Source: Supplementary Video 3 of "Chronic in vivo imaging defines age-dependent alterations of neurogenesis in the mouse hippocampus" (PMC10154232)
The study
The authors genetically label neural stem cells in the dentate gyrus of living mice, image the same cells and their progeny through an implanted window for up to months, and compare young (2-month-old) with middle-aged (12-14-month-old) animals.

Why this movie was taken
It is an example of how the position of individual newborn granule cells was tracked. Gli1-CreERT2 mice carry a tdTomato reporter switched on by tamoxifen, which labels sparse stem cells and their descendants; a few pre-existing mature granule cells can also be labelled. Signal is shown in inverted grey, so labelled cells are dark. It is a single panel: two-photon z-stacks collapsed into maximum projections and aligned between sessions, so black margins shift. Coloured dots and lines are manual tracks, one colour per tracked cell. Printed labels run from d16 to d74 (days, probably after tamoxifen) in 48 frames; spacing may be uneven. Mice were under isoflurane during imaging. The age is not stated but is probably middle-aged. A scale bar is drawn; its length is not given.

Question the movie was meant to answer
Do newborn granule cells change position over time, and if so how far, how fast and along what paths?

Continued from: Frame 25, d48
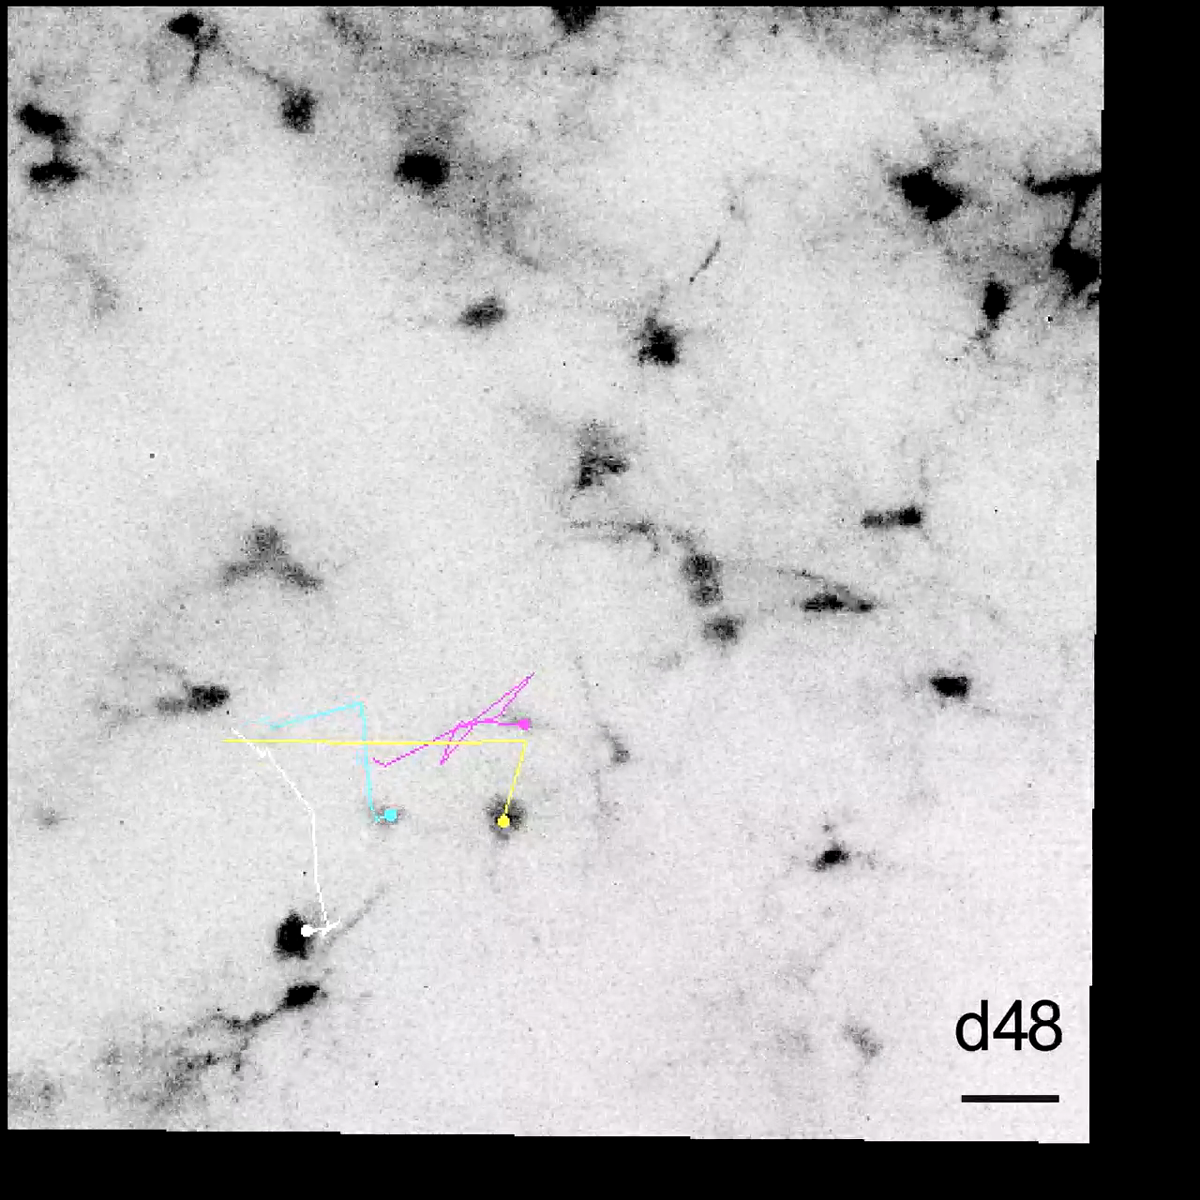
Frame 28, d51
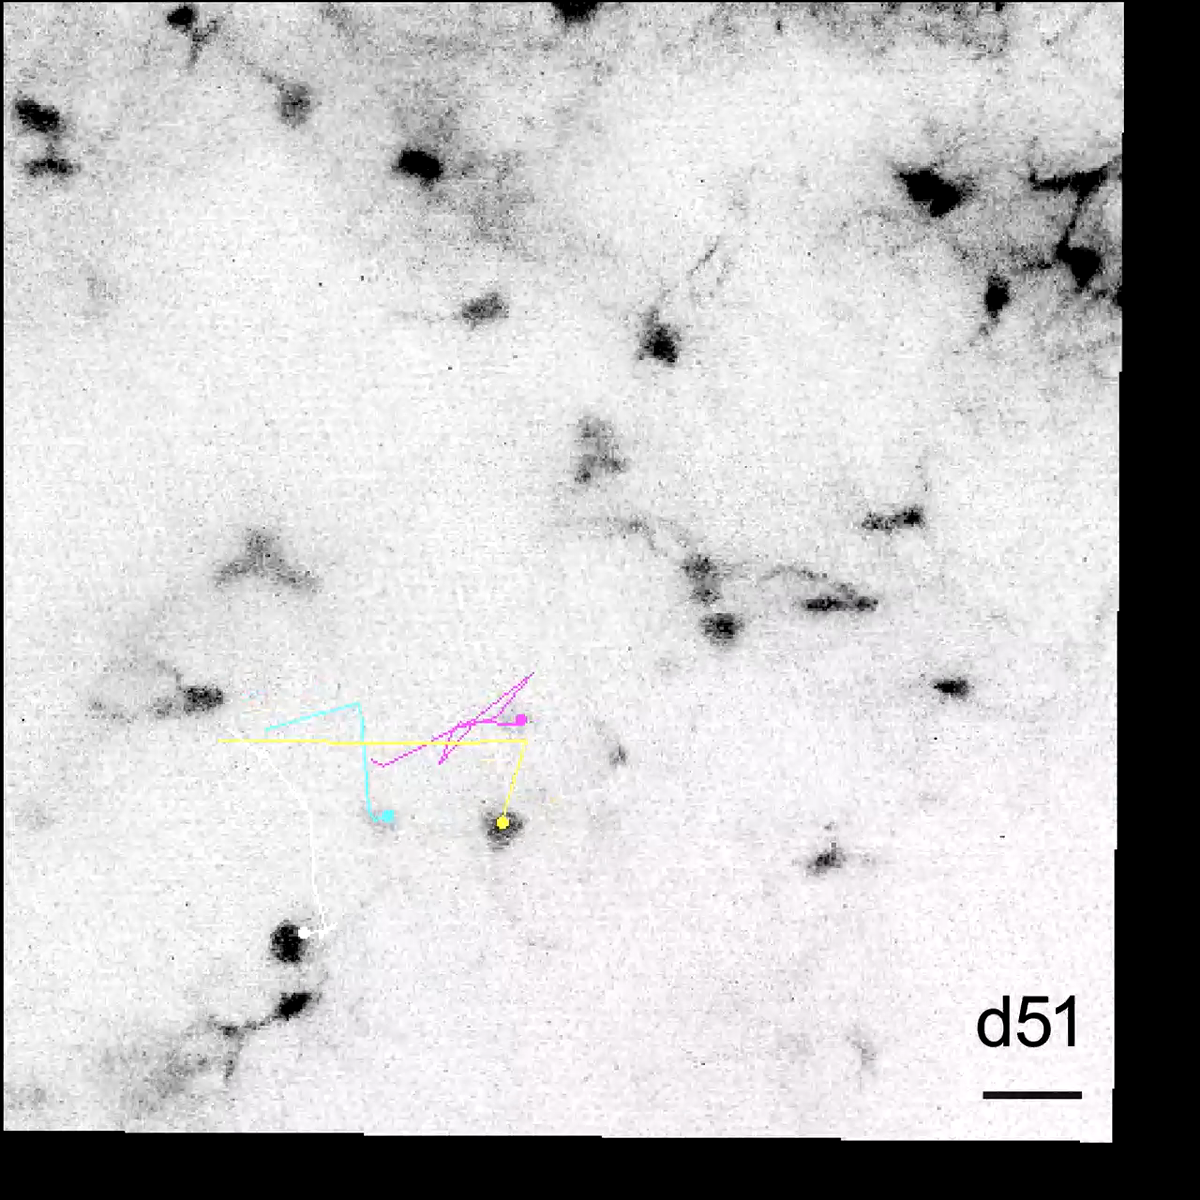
All four tracked cells of the lineage have now stopped together, so migration appears to be giving way to settling. Their markers shift by less than a tenth of a bar from d48 to d51. The cell first tracked at d36 has stayed put since d47, its longest pause so far. This weakens the idea that it is still repositioning, although its soma remains barely visible. Its net displacement from the first tracked point is about one and a half bars, much less than the length of its zigzag path; the second cell ended about three bars from its start. If the matches hold, cells of one lineage disperse unequally, probably through differences in burst number and direction.

The second cell keeps a distinct soma as the field dims. Fine processes, including those of untracked cells, are clearer at d49 and weaker by d51, so neither outgrowth nor retraction is indicated. The parent stays in place, with no new daughter evident.

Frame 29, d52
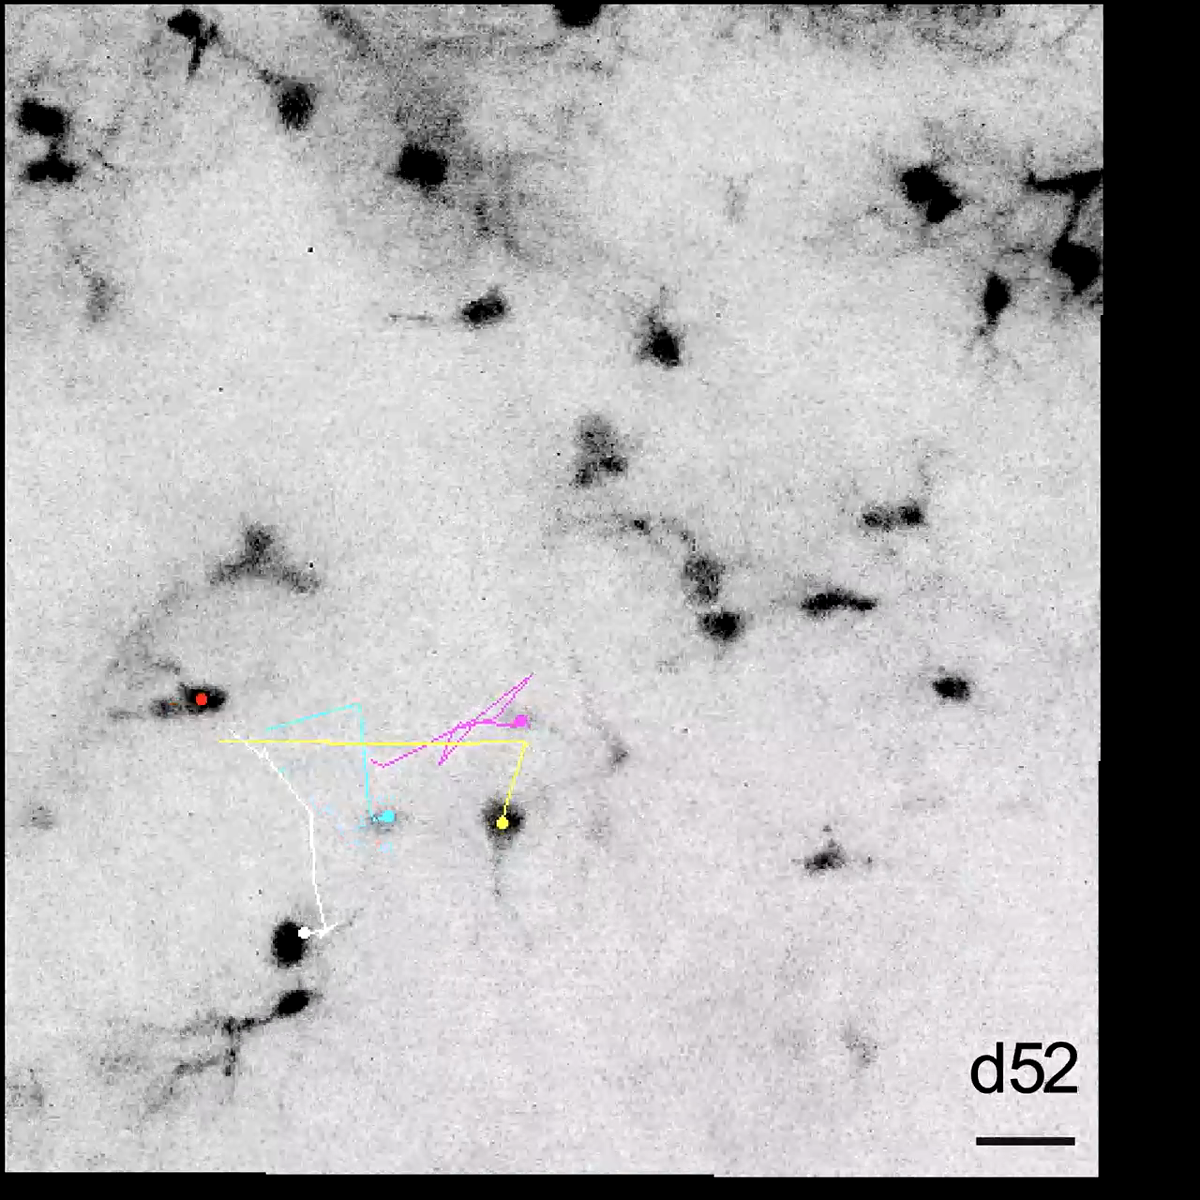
The lineage may be starting another round of neuron production, since a fifth track begins at d52 directly on the soma we have called the parent. That soma has not moved and still has its process, with a small lobe toward the process side that was already hinted at by d51. The marked body could be a new daughter lying against or over the stem cell, but no division or separation is visible. Alternatively, part of what I called the parent was already a daughter, so the reading of a persisting single stem cell is now less secure. Movement away over coming days would help decide.

The four earlier cells stay settled. The second cell's thin process, about one bar long, is visible again in this higher-contrast session, supporting a lasting, probably dendritic process and sampling as the cause of its earlier fading. Untracked cells also darken in place, so greater tdTomato expression is not indicated.

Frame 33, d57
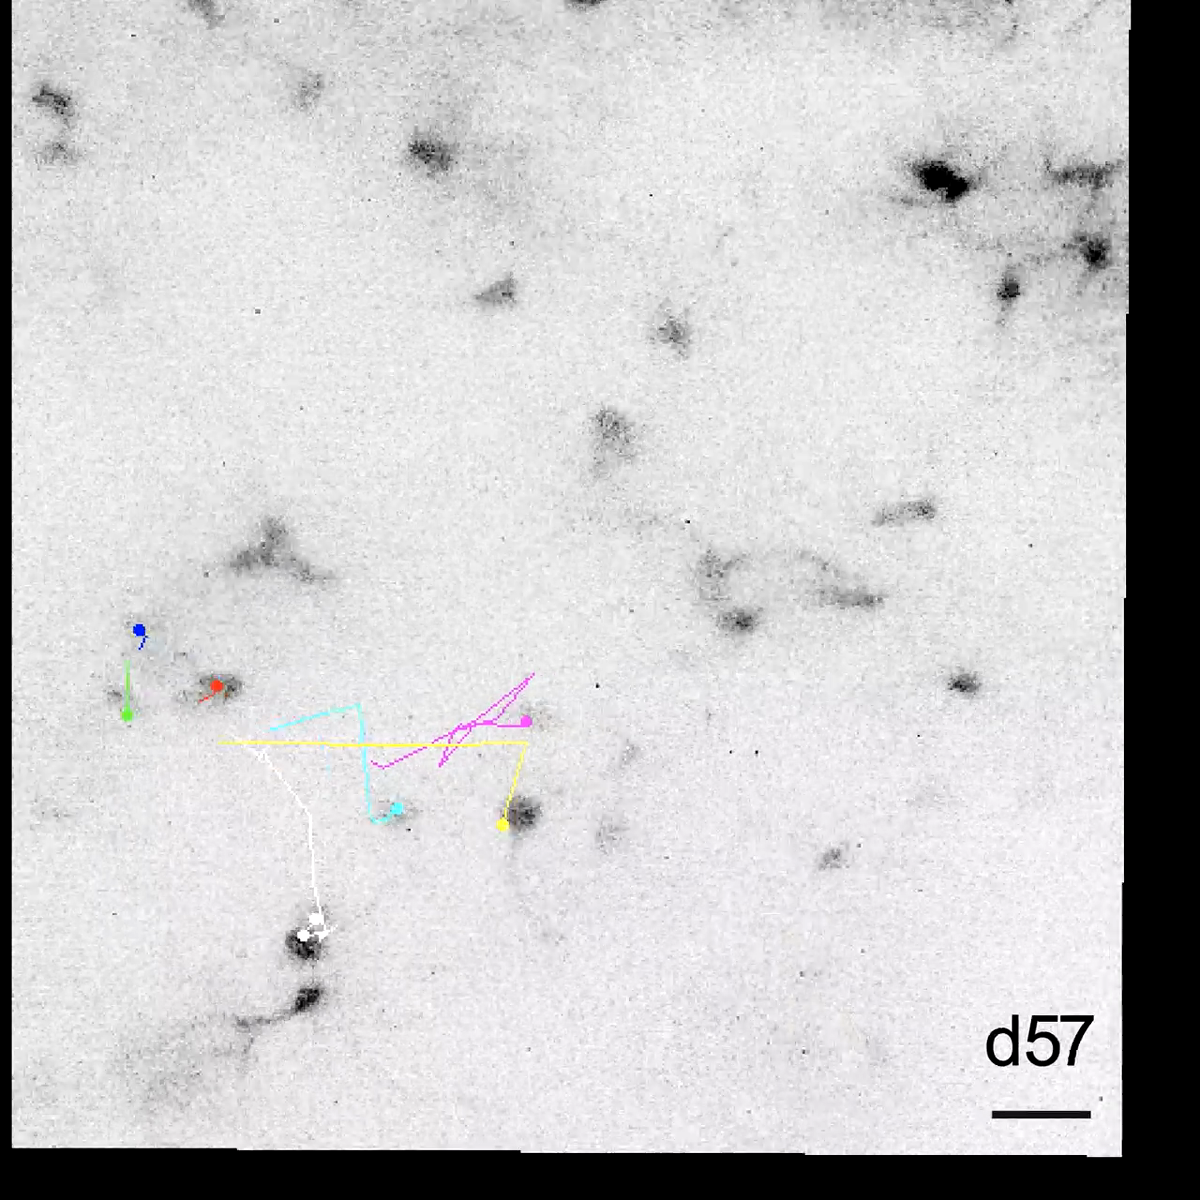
The parent's neighbourhood seems to be releasing a third group of newborn cells. Two tracks begin almost touching at d54, about four-fifths of a bar from the parent on its process side, opposite the earlier departures. By d56 one has moved roughly half a bar, away from its partner and across the parent's former process line, while the other hardly shifts; neither advances clearly at d57. A close pair that then separates suits sisters from a progenitor division. The lobe seen at d52 is no longer distinct at d54 and could have been their precursor, but no division is visible. Both markers lie on weak profiles in the parent's branching process region, so arbor fragments remain possible.

The cell first tracked at d52 stays on the parent, so its identity is unresolved. Its small d57 shift matches untracked somata, so it is residual alignment. The older cells remain settled, and the second cell keeps its thin process through d56. A second marker beside the first daughter at d57 leaves that crowded site harder to interpret. General fading reflects a dimmer session.

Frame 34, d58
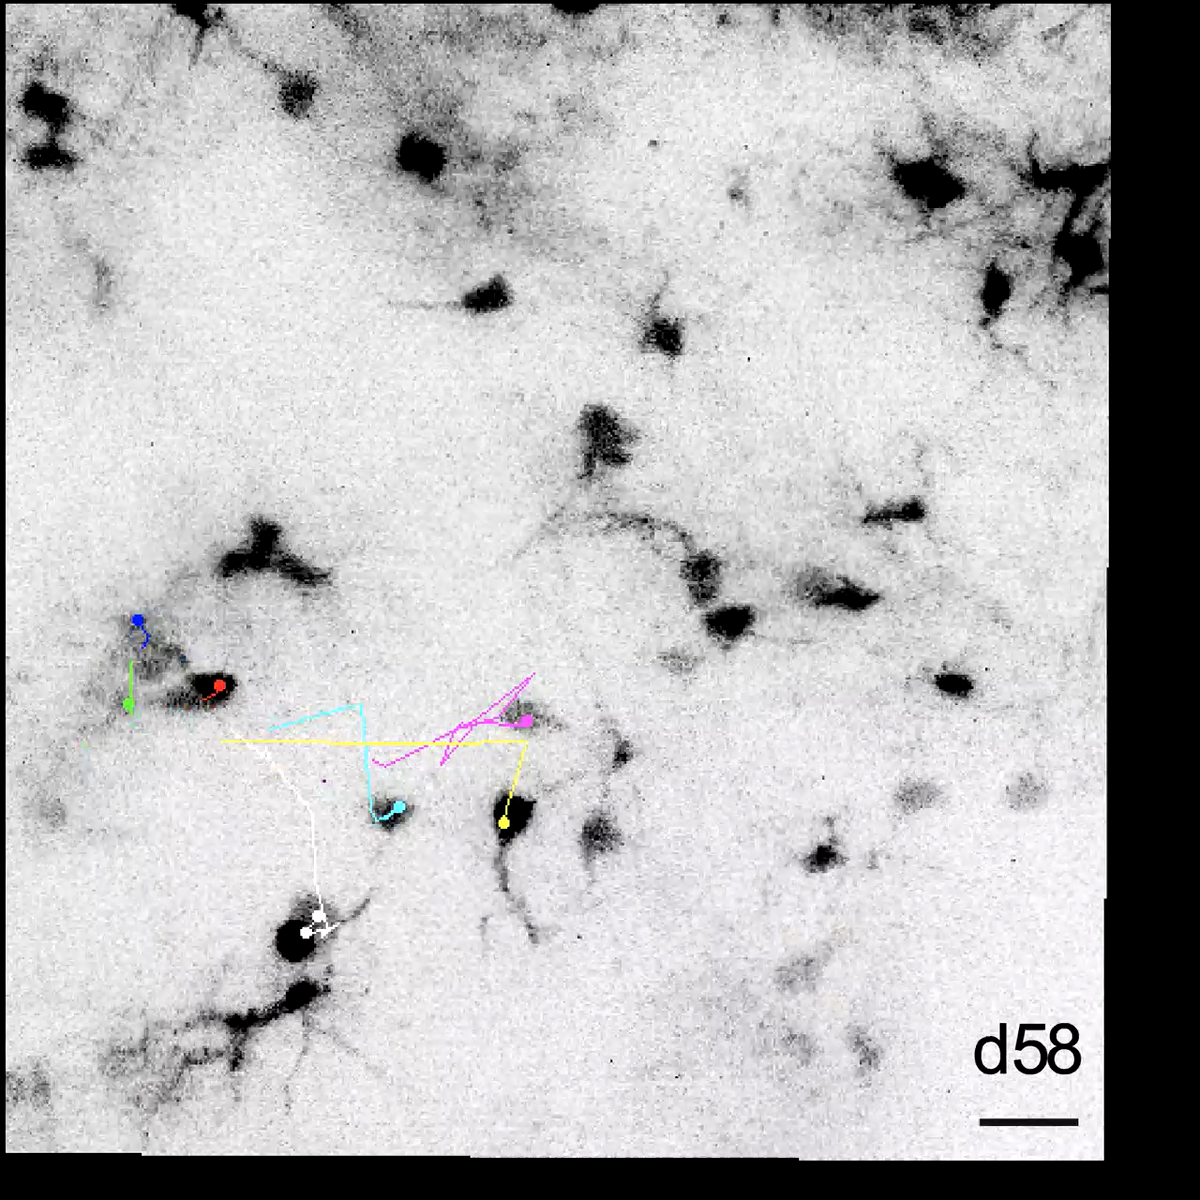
The newborn cells barely move from d57 to d58, but this higher-contrast session shows how far they have differentiated. The second cell's soma now bears a process slightly over one bar long, with a fork or side branch near its far end. This suits a young granule neuron elaborating a dendrite, but the branch need not be a day old, because untracked cells regain fine processes at the same time.

At least four untracked compact somata also become visible at d58, one beside the second cell and others farther across the field, where even the stronger d45 and d49 sessions showed little or no distinct soma. So many cells cannot plausibly have been born or arrived in one day. A change in sampled depth or detection has probably revealed young neurons that were accumulating tdTomato.

The sibling's marker now lies on a compact soma, and the cell first tracked at d36 sits beside a faint, tapered body, so both matches gain support. At the first daughter's site a paler body adjoins the bright soma, favouring two neighbouring cells; the thin process there is the long-standing one.

The two cells first tracked at d54 shift together by only a tenth of a bar. Both lie at the edge of the parent's diffuse arbor without distinct somata, so my reading of a third group released there is now weaker. The stem-like parent keeps its tapered soma and branching process.

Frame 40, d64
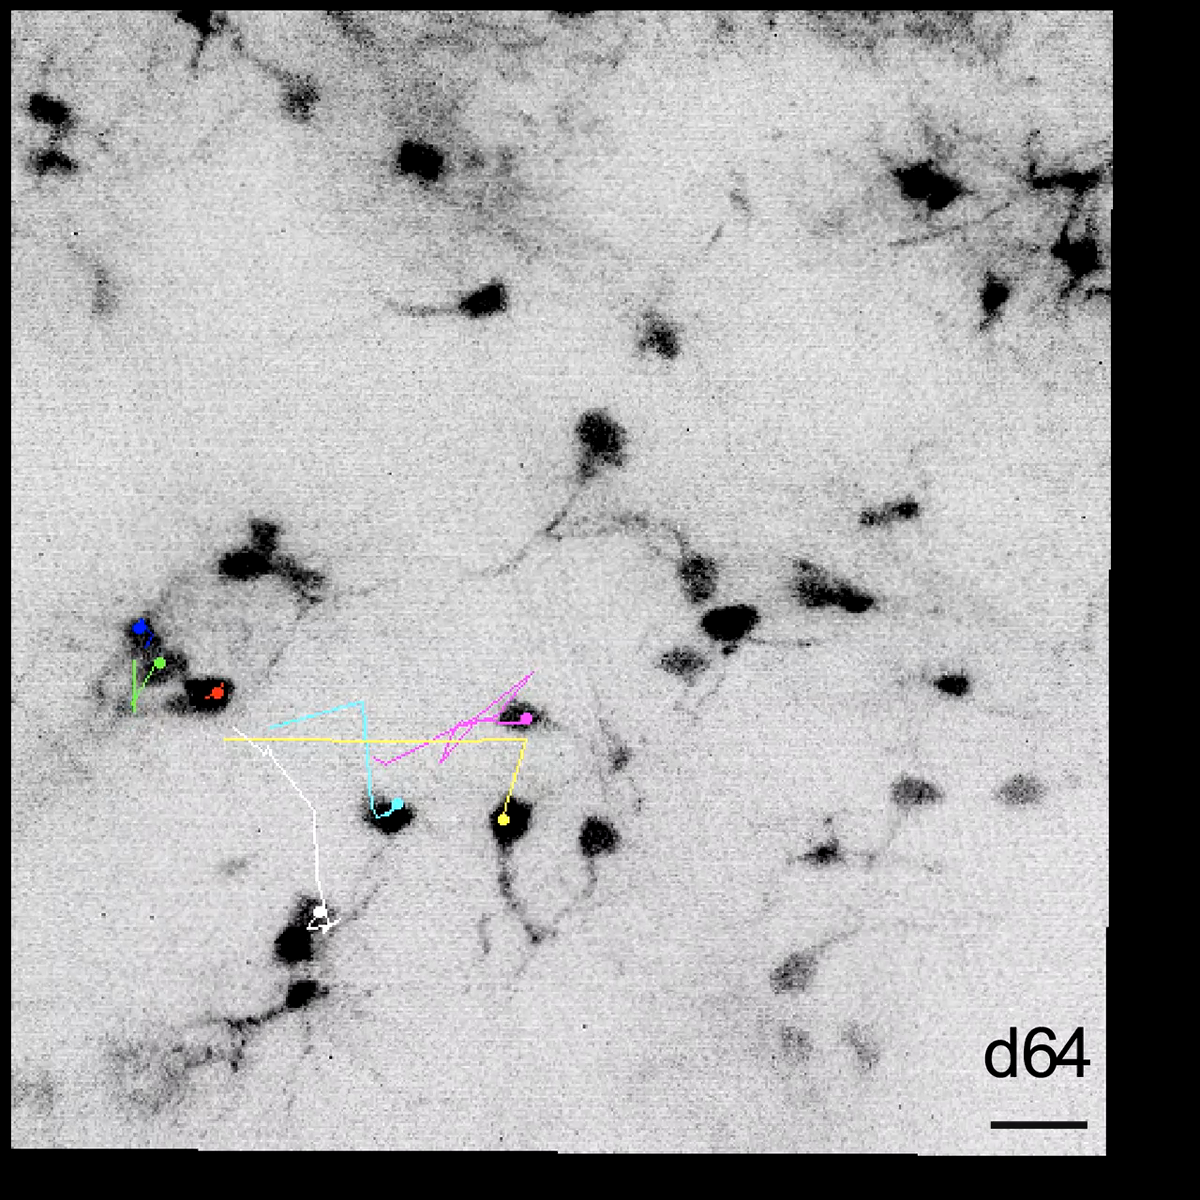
The most recently tracked cells now look more like genuine newborn cells. Beside the parent, compact tdTomato-positive bodies emerge from d59 and are clear by d64 where d58 showed mostly diffuse arbor, which restores support for a third group that I had weakened. One track returns a little under half a bar toward its partner by d60 and then stays. A body already lay at that destination at d59, when the marker was still elsewhere, so this is better read as the track finding its cell than as a cell travelling. The marker on the parent does not depart.

The older cells hold position while their somata become clearer. The sibling and the cell first tracked at d36 stand out even though some untracked cells pale at d64, consistent with maturation. The untracked somata revealed at d58 also strengthen and show processes, so young neurons are maturing beyond the tracked group, though depth sampling may contribute.

The sibling grows a thin process of its own, faint at d58 to d60 and reaching toward the first daughter's pair by d64. It runs almost parallel to the pair's older process, and the two are separate. The second cell's process meets a neighbour's at its far end, so the fork I described at d58 may partly be overlap.

At the touching pair, the base of the process has become a thick third lobe, either another cell against it or a swollen process.

